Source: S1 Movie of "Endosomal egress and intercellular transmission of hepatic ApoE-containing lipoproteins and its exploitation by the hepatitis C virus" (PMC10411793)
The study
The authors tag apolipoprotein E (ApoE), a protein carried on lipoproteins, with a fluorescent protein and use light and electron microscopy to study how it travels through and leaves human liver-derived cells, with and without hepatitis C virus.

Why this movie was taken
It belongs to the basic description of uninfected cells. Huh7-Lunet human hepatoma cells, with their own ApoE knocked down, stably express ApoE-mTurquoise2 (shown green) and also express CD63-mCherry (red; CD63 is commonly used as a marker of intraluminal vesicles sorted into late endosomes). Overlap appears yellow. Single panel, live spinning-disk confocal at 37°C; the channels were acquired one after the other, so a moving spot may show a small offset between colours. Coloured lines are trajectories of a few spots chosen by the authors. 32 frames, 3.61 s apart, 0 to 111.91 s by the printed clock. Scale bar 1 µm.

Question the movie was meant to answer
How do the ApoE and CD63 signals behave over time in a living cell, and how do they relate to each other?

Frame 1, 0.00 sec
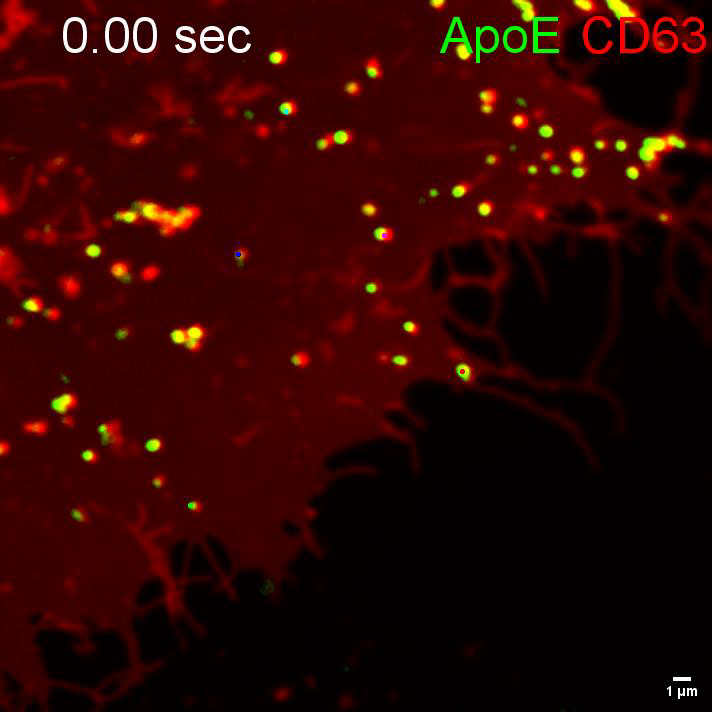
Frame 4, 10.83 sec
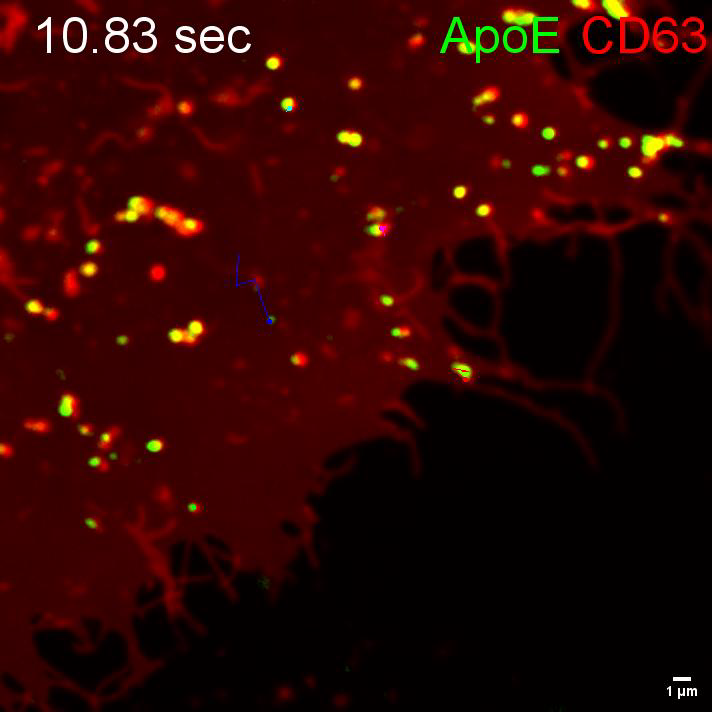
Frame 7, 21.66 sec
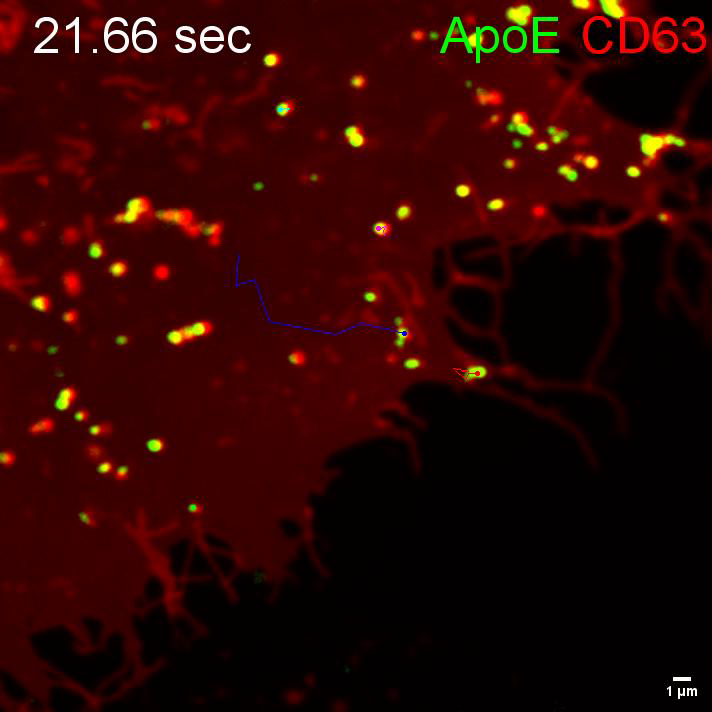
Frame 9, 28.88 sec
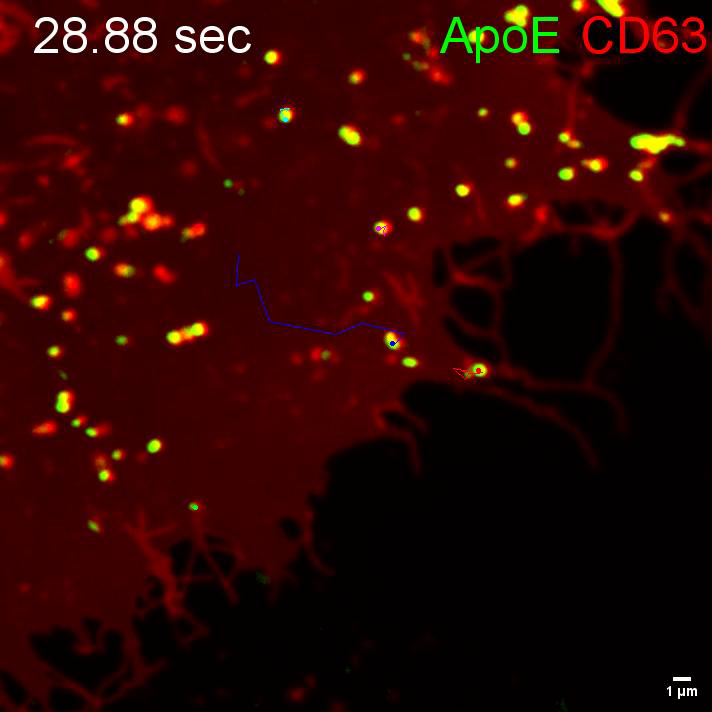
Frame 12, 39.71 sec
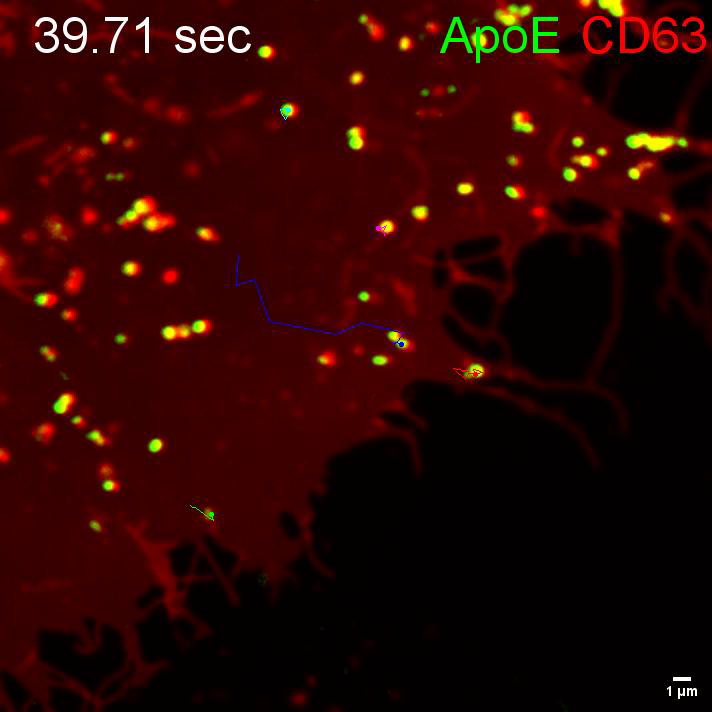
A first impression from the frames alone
A nearly stationary ApoE-rich spot brightens mid-movie, then acquires a close CD63 neighbour and dims. Seen: this spot is faint in ApoE for about 40 s, becomes clearly brighter around 43-51 s without moving much, and keeps little CD63. From about 97-101 s a faint CD63 signal lies beside it. It gets closer by 105-108 s, and the ApoE spot looks dimmer at the end. Inference: ApoE may be delivered to a CD63-poor compartment, which later meets a CD63-bearing one, as in endosome maturation or transient contact. A small focus change could cause the brightness change, and the CD63 spot may only pass by.

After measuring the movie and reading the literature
One still ApoE spot doubles, then fades
In one liver-derived cell, one nearly still spot of the lipoprotein protein ApoE doubled in brightness within about seven seconds while its endosome marker rose by a third, then faded; it also became slightly sharper when bright, so a small vertical movement is a likelier cause than delivery of new ApoE.

The needed test, a z-stack with simultaneous colours, cannot be run on these movies, so the cause stays open. A width test on the existing frames came out against delivery.

The first reader's sequence is real, for one spot in one cell. A lone ApoE-rich spot left of the three-body group stays dim for about 40 s, then doubles in ApoE between 39.7 and 46.9 s with only about 0.2 µm of sideways movement. It was 1 of 29 isolated tracks to pass an abrupt-rise criterion. Three other spots rose 1.6- to 2-fold more gradually or while moving, so brightening itself is not unique. A bright neighbour and the field mean do not step, excluding a stage-wide change.

Refinements: the spot is not CD63-free; its weak CD63 signal rises by about a third and partly falls back. Colour bleed explains only 3%, and a perfectly co-focused vertical move would have doubled it. Dimming starts near 65 s and removes about a quarter of the signal before the CD63 neighbour arrives.

The neighbour appears at 97.5 s as a streak, closes in until 108.3 s, and is gone as a separate body at 111.9 s. ApoE drops 23% in the frame of closest contact. With one frame afterwards, passing, tethering, transfer and merging cannot be separated.

What caused the doubling? The spot is 7-10% narrower when bright and widens again as it fades, at every display offset tried. That fits a body moving into and out of focus; a second body added beside it should widen it. No incoming body is visible, and both colours fall together. Against this, ApoE rises far more than CD63, so vertical movement needs a colour offset in depth. That is plausible because the colours are already 0.2 µm apart sideways, but it is untested, and the narrowing is smaller than a point-source model predicts. I give vertical movement about 60% and a second ApoE body about 28%.

In S2 the strongest rise is a visible ApoE spot docking on a CD63-rich body and leaving: the detector finds docking, and overlap can mimic gain. None of the 3 opened movies clearly repeats the event. The paper uses S1 for motility and does not show it; Fig 3H has a similar ApoE trace in a plasma-membrane event. Brightness changes of single vesicles during kisses are known for other cargo. Endosome maturation is unsupported and delivery undecided.

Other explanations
1. A second ApoE-rich, CD63-poor body joined or overlapped the spot, about 28%. For: added signal about 5:1 ApoE to CD63 in display units versus 1.6:1 before; carriers can move several µm between frames, so arrival could be missed. Against: spot narrows rather than widens; nothing seen arriving or leaving while about half the gain is lost.
2. Contact or release at the ventral plasma membrane, about 7%. For: Fig 3H has an ApoE rise, plateau and decay of similar shape. Against: no membrane or pH reporter in S1; CD63-mCherry does not disperse.
3. Whole-field focus, exposure, bleaching or display change, <3%.
4. Codec colour bleed, <2%.
Late contact, judged separately: pass-by or brief tether about 70%, ApoE transfer or merging about 30%. The one-frame ApoE drop coincides with contact and on-spot red ends higher than before it, but only one frame follows and the spot was already fading.
Endosome maturation is not supported: no sustained CD63 acquisition is shown. Rab5/Rab7 identity cannot be tested in these movies.

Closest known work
PMC10411793 (source, opened): Fig 3H, single ApoE body with fast rise, plateau and decay. Same: ApoE tag, cell background, time scale. Differs: pHluorin reporter, read as secretion.
PMC9359993 (opened), the nearest outside paper: brightness of single docked vesicles falls or rises during kiss-and-run as cargo passes. Same: single-body brightness change during contact. Differs: C. elegans and HeLa, early/recycling endosomes, transferrin receptor/Glut1, many events with genetic controls. What would be left as new is only ApoE as the cargo, and that is undemonstrated here.
PMC8186482, PMC5026700 (abstracts only): late endosome-lysosome kissing and fusion. PMC11416059, PMC11942602 (openings only): tools to follow ApoB or VLDL. My few searches found no report of a stepwise ApoE gain in a CD63-poor body.

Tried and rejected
Whole-field focus, exposure, bleaching, display change. Codec bleed. Defocus identical in both colours: predicts red about x2.1, measured x1.35. My first reading that width was unchanged (free offset per frame): with one common offset the spot narrows at peak. My first reading that no other isolated spot rises: three others rise 1.6-2.0x more gradually or while moving. Red/green slopes of other spots scatter from below 0 to about 2, with several near the target's 0.4-0.5, so they do not discriminate. Mock versus colchicine rates: too few events, different crowding.

